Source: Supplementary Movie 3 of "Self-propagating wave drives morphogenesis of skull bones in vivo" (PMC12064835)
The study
The authors explant whole skull caps from mouse embryos, film the growing frontal bone in culture, and combine this with stiffness measurements, physical modelling and perturbations to ask how the bone expands toward the top of the head.

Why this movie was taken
It is part of the basic description of cell behaviour at the osteogenic front, the border between labelled osteoblasts and undifferentiated mesenchyme. The explant is an E13.75 Osx1-GFP::Cre skull cap with no treatment mentioned. The GFP::Cre fusion protein marks osteoblast nuclei; mesenchyme ahead of the front is present but unlabelled, and cell outlines are not shown. Single panel, apparently inverted greyscale, so darker means more GFP. Movies in this study were generally analysed as maximum projections, so overlapping nuclei may lie at different depths. The printed clock runs from 0 to 290 min, probably about 10 min per frame. Scale bar 50 µm. The paper does not say which side of this view faces the skull midline.

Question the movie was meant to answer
When labelled cells near the front divide, how are the divisions oriented, if in any consistent way, relative to the axis of bone growth?

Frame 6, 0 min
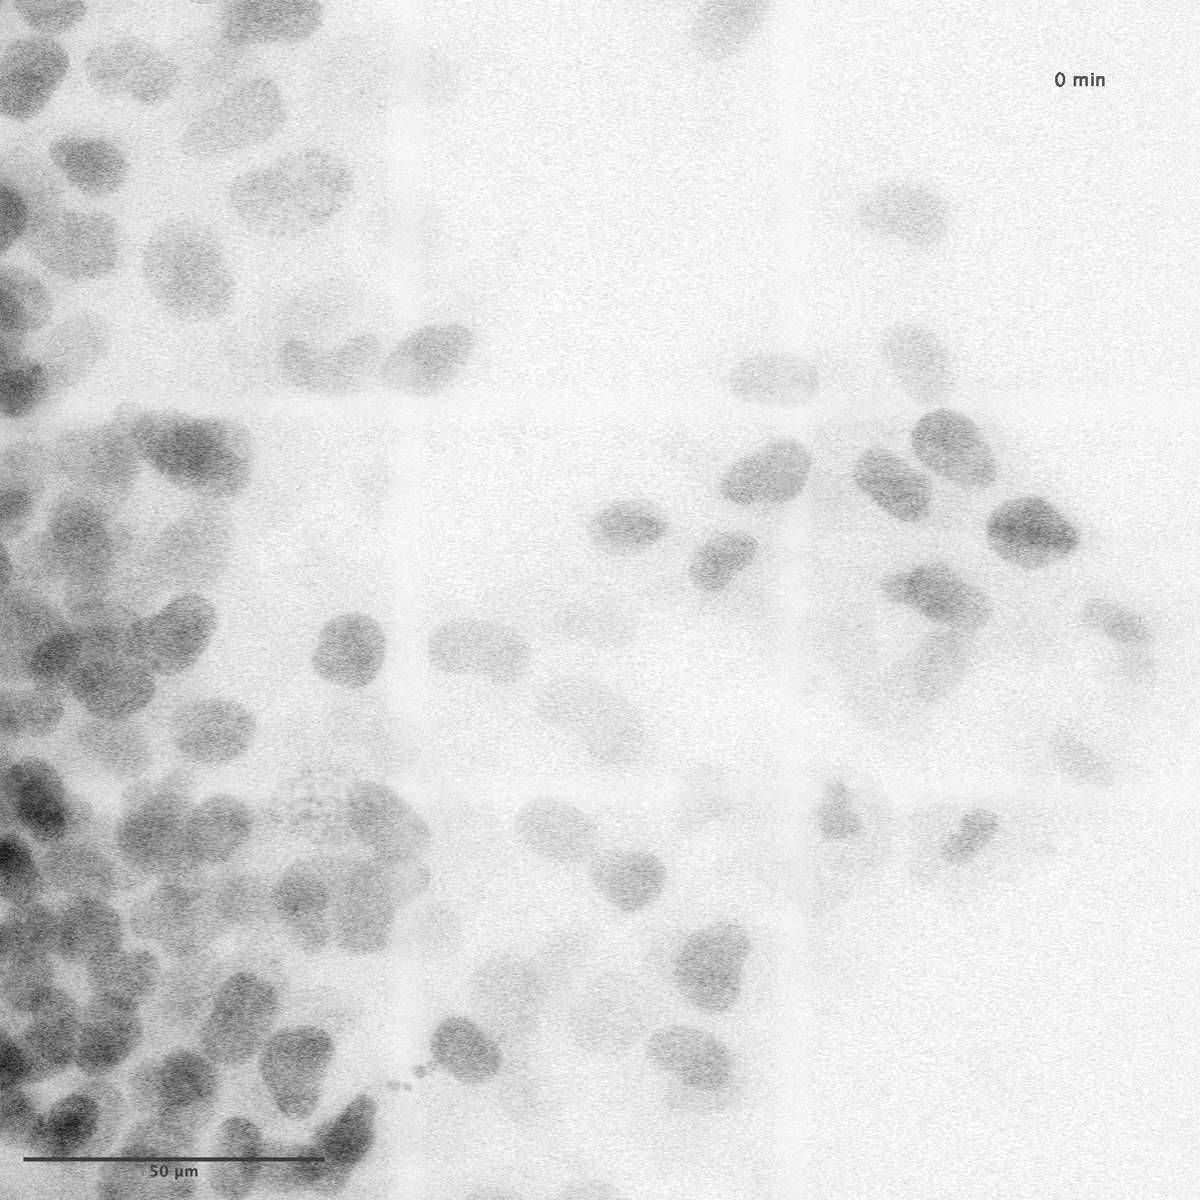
The growing edge of the frontal bone is a gradient of commitment. Mesenchymal cells turn on Osterix (Osx1), the transcription factor needed to become osteoblasts, and in general the bone expands as such cells are recruited, divide, move and lay down collagen-rich matrix. Here the Osx1-driven GFP::Cre fusion marks osteoblast nuclei, which lie crowded and overlapping on one side and thin out into scattered, mostly fainter nuclei on the other. The pale spaces between them are probably filled by unlabelled mesenchyme and matrix, so this is a loose border rather than a sharp edge. Growth probably runs from the dense side toward the sparse side, though the midline direction is not given. The fainter nuclei may have switched on Osx1 recently, or may simply lie deeper.

The movie asks whether dividing cells align their spindles with that axis, which could place daughters forward along it. Most nuclei are smooth ovals with varied long axes, as expected in interphase. One faint nucleus at the edge of the dense region is coarsely speckled, possibly from chromatin condensing before mitosis, although degeneration is also possible. Small GFP-positive fragments near another nucleus may be remnants of a dead cell. No division axis can be read yet.

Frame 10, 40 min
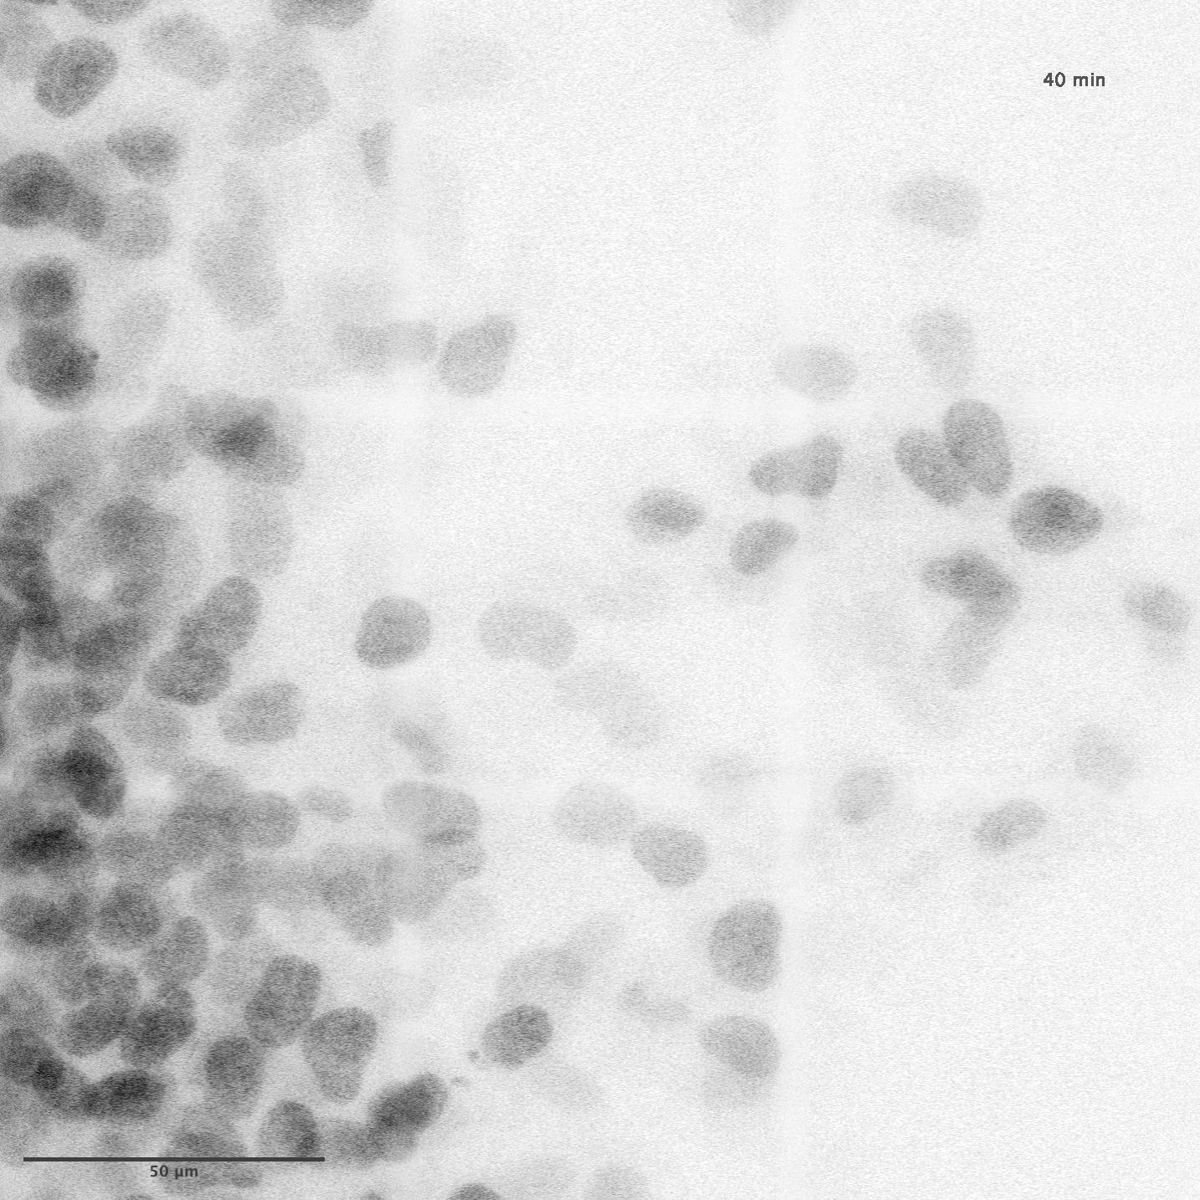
Two labelled cells at the border of the dense region have gone through mitosis, confirming that the speckled nucleus noted earlier was condensing its chromosomes, not degenerating. In both cells the chromosomes, which stay GFP-positive, were a coarse ring by 10 min, formed a plate by 20 min and had separated into two bars by 30 min. Osterix-positive cells therefore still proliferate here. The daughter chromatin sets, now fainter and broader, probably are decondensing.

Both plates stood mostly across the presumed growth axis, and the daughters separated mainly along it, about 15° off in one cell and 30° in the other, reaching roughly 20 µm apart. Two divisions cannot establish a bias. A third faint nucleus, farther toward the sparse side, speckled at 30 min and is now a compact band; its final axis is open, since spindles can rotate.

Meanwhile most nuclei shifted roughly 4–10 µm toward the sparse side. That may be front advance, explant drift or both.

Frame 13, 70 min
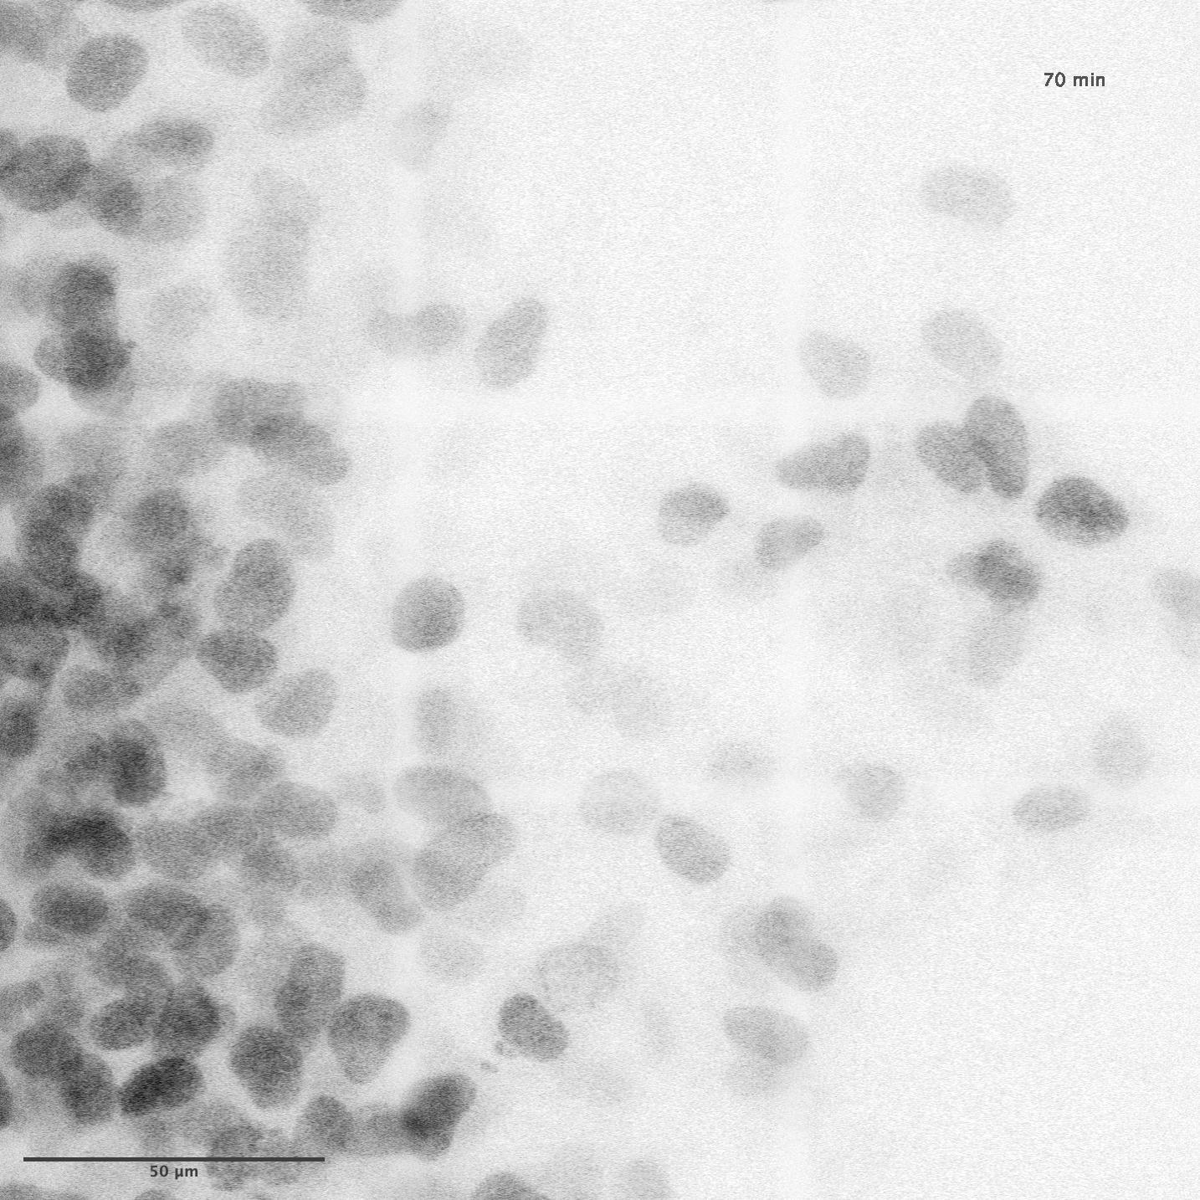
A third labelled cell has now divided, ahead of the dense region, while the first two return to interphase. Its compact chromatin band split between 40 and 50 min into two parallel bars about 14 µm apart, roughly 40° off the presumed growth axis. The band had lain closer to that axis at 40 min, so the spindle probably turned before or during separation. The trailing daughter's chromatin has since broadened as it decondenses, and the leading one moved against a larger nucleus that now hides it. The earlier daughters' chromatin has likewise spread into broader, fainter, rounded nuclei. All three resolved divisions lie nearer the axis than its perpendicular. Nearby, a faint nucleus has turned rounder and granular, perhaps starting mitosis.

Farther toward the sparse side, one nucleus has become two, but without visible condensation or a plate; more likely, overlapping neighbours slid apart at different depths.

Most nuclei shifted another 4–8 µm toward the sparse side. The fragments of the presumed dead cell were carried about 5 µm the same way, so much of this motion is passive bulk transport, by tissue advance or explant drift. Several dense-region nuclei moved farther than some ahead, so spacing changes locally, which need not mean that cells exchange neighbours.

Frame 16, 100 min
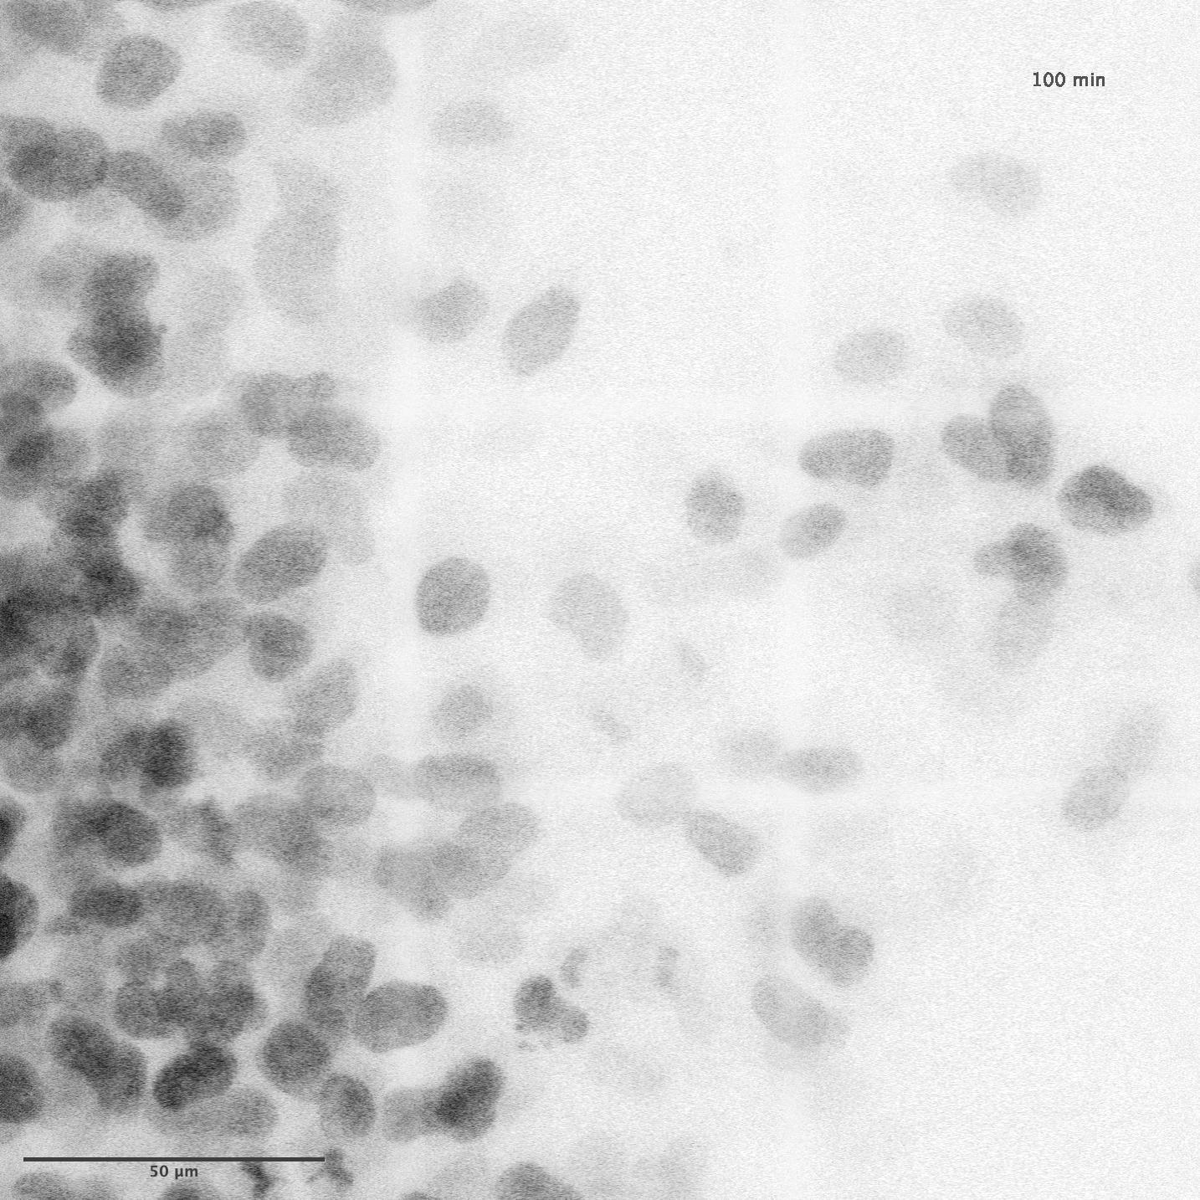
Three more labelled cells have completed chromosome separation, so proliferation reaches from the dense region well into the sparse zone. The granular nucleus suspected of entering mitosis condensed by 80 min, stood as a plate across the presumed growth axis at 90 min, and now shows two chromatin bars about 15 µm apart, almost exactly along that axis. A cell near the scale bar separated similarly, within about 10°, its plate apparently turning from oblique to transverse beforehand. A fainter cell ahead of the front divided at roughly 40°.

All six resolved divisions thus lie closer to the growth axis than to its perpendicular. This suggests a bias, but the sample is small and seen in projection. In the dense region, another cell has formed a transverse plate, its outcome open.

The nucleus beside the fragments has become lobed, from squeezing, overlapping debris or possibly early death. Most nuclei again shifted 4–7 µm, dense and sparse alike, favouring bulk transport.

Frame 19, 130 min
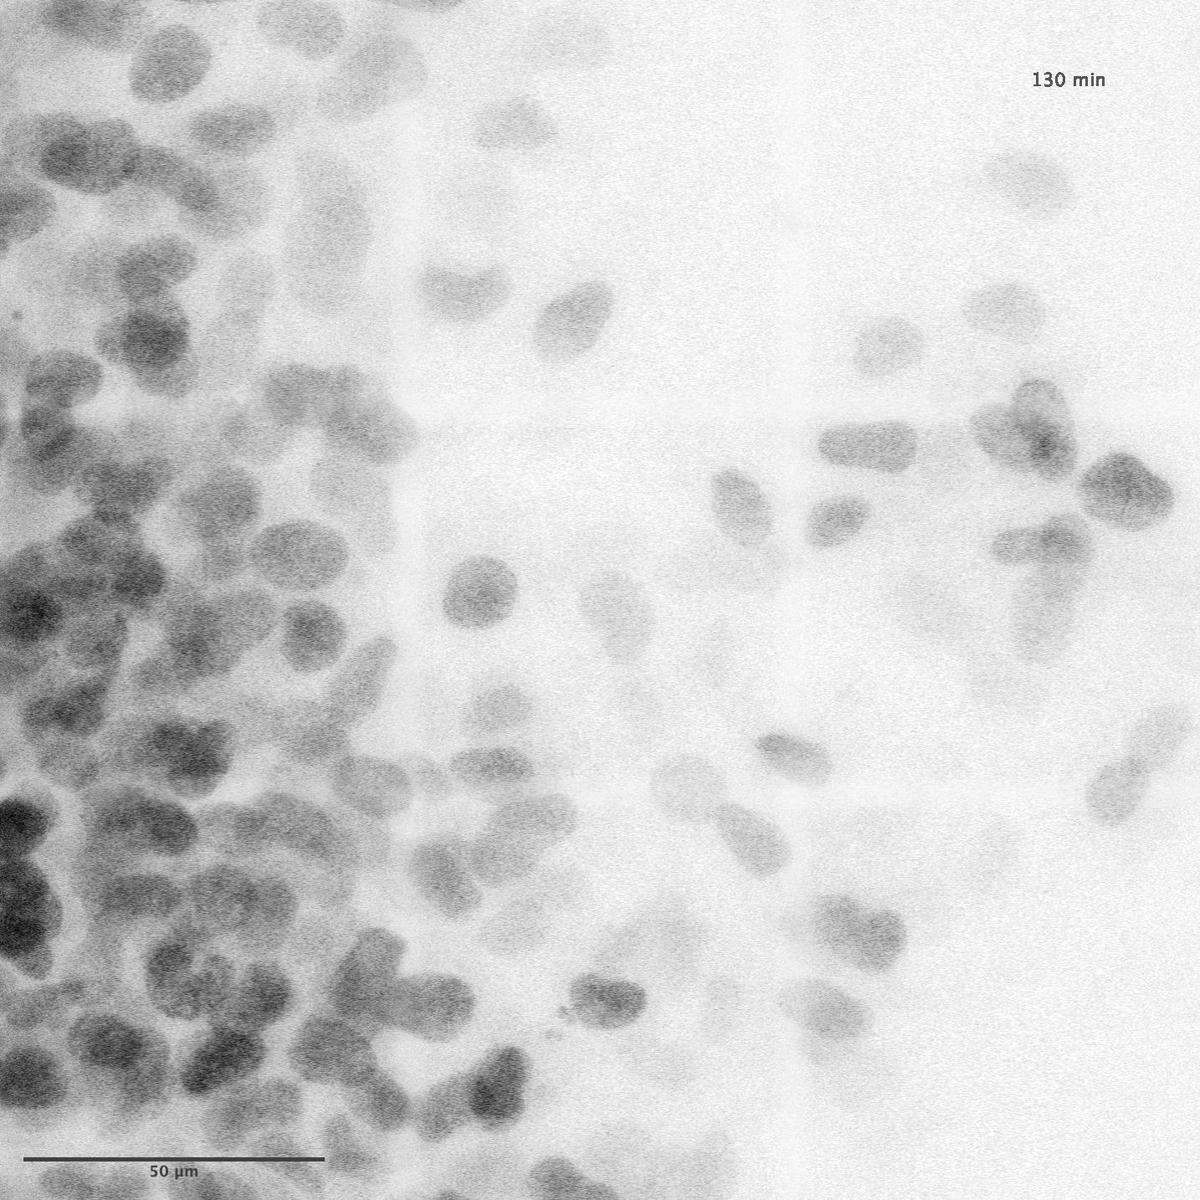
Another Osterix-positive cell has divided close to the presumed growth axis. The transverse plate in the dense region had split by 110 min into two narrow chromatin bars about 18 µm apart, roughly 20–25° off that axis. By 120 min they had blurred into the surrounding nuclei. All seven resolved divisions now lie nearer the axis than its perpendicular, still a small sample seen in projection.

The three pairs separated at 100 min have faded as their chromatin decondenses, several now hard to distinguish from neighbours. No clear new plate is present, but one dense-region nucleus is lobed and coarsely granular, probably already condensing its chromatin, so mitosis has not stopped.

The nucleus beside the fragments was smooth and oval by 110 min and has since moved ahead of them, so its lobes were probably overlapping debris or temporary deformation, not death.

Most nuclei moved another 3–6 µm toward the sparse side, again including those well ahead. Some interphase nuclei also bent or flattened, probably as cells squeeze past neighbours or change shape.

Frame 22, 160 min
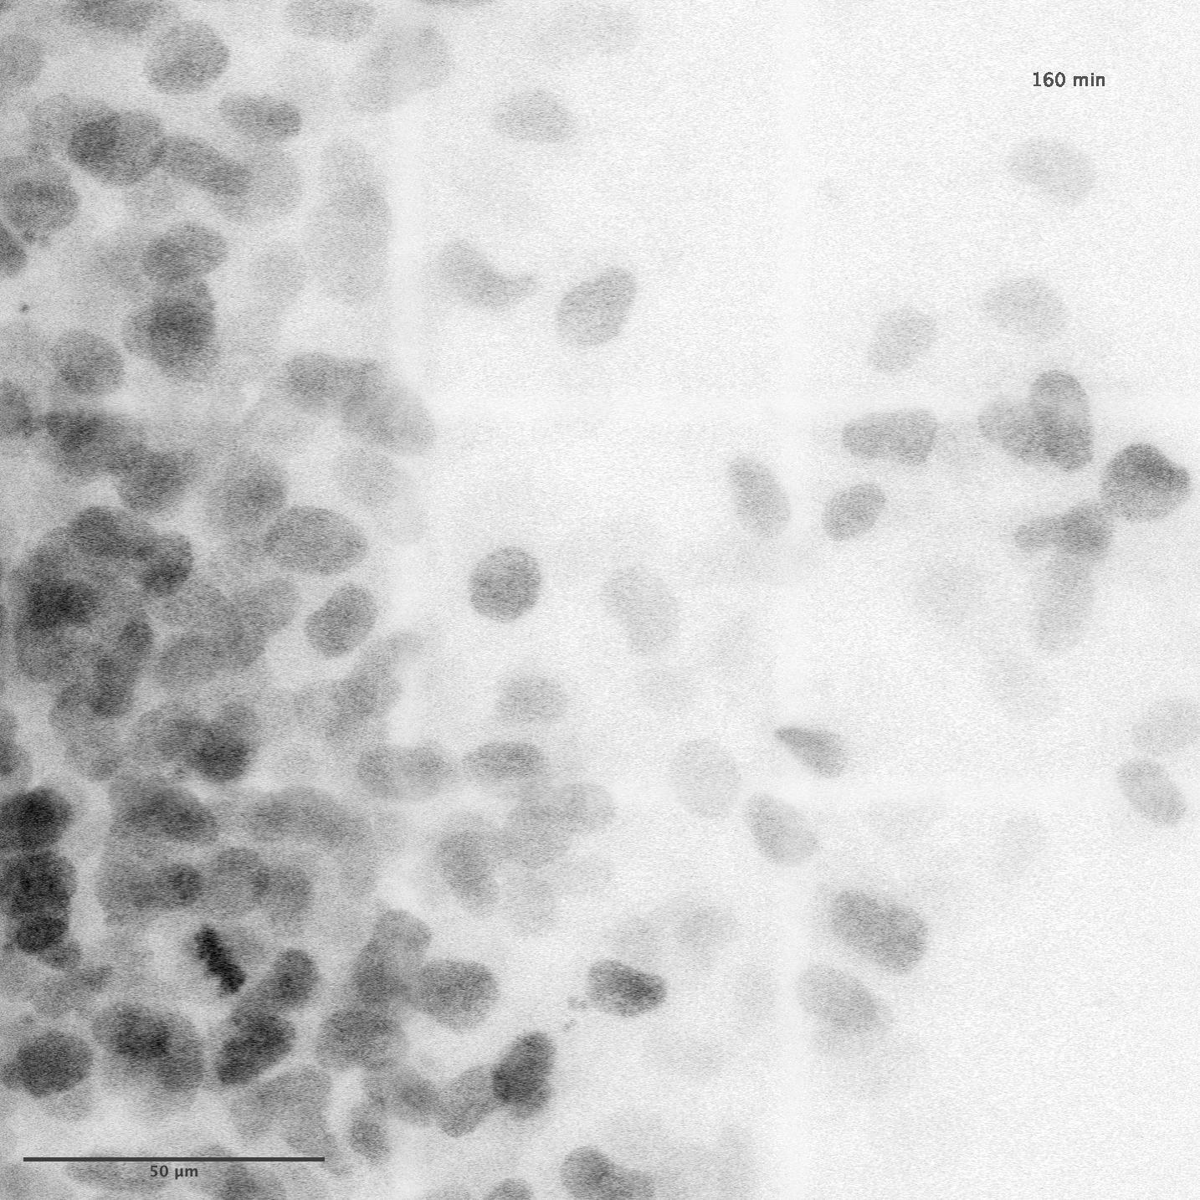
Another Osterix-positive osteoblast in the dense region is in mitosis. Its lobed, granular nucleus of 130 min had coarsely clumped chromatin by 140 min. By 150 min this had gathered into a ragged bar, probably after the nuclear envelope broke down and spindle microtubules captured the chromosomes. It is now a tighter plate about 12 µm long. Its angle barely changed over the last 10 min, so the spindle is not visibly turning. A spindle normally lies perpendicular to the plate, which predicts daughters separating about 35° off the presumed growth axis. That would fit the bias of the seven resolved divisions only loosely, and it does not count until the chromosomes separate.

Elsewhere, most nuclei moved about 4 µm toward the sparse side, and the cell fragments moved almost as far, still favouring bulk transport. A few sparse-zone nuclei became wedge-shaped or tapered, probably from local squeezing or cell elongation.

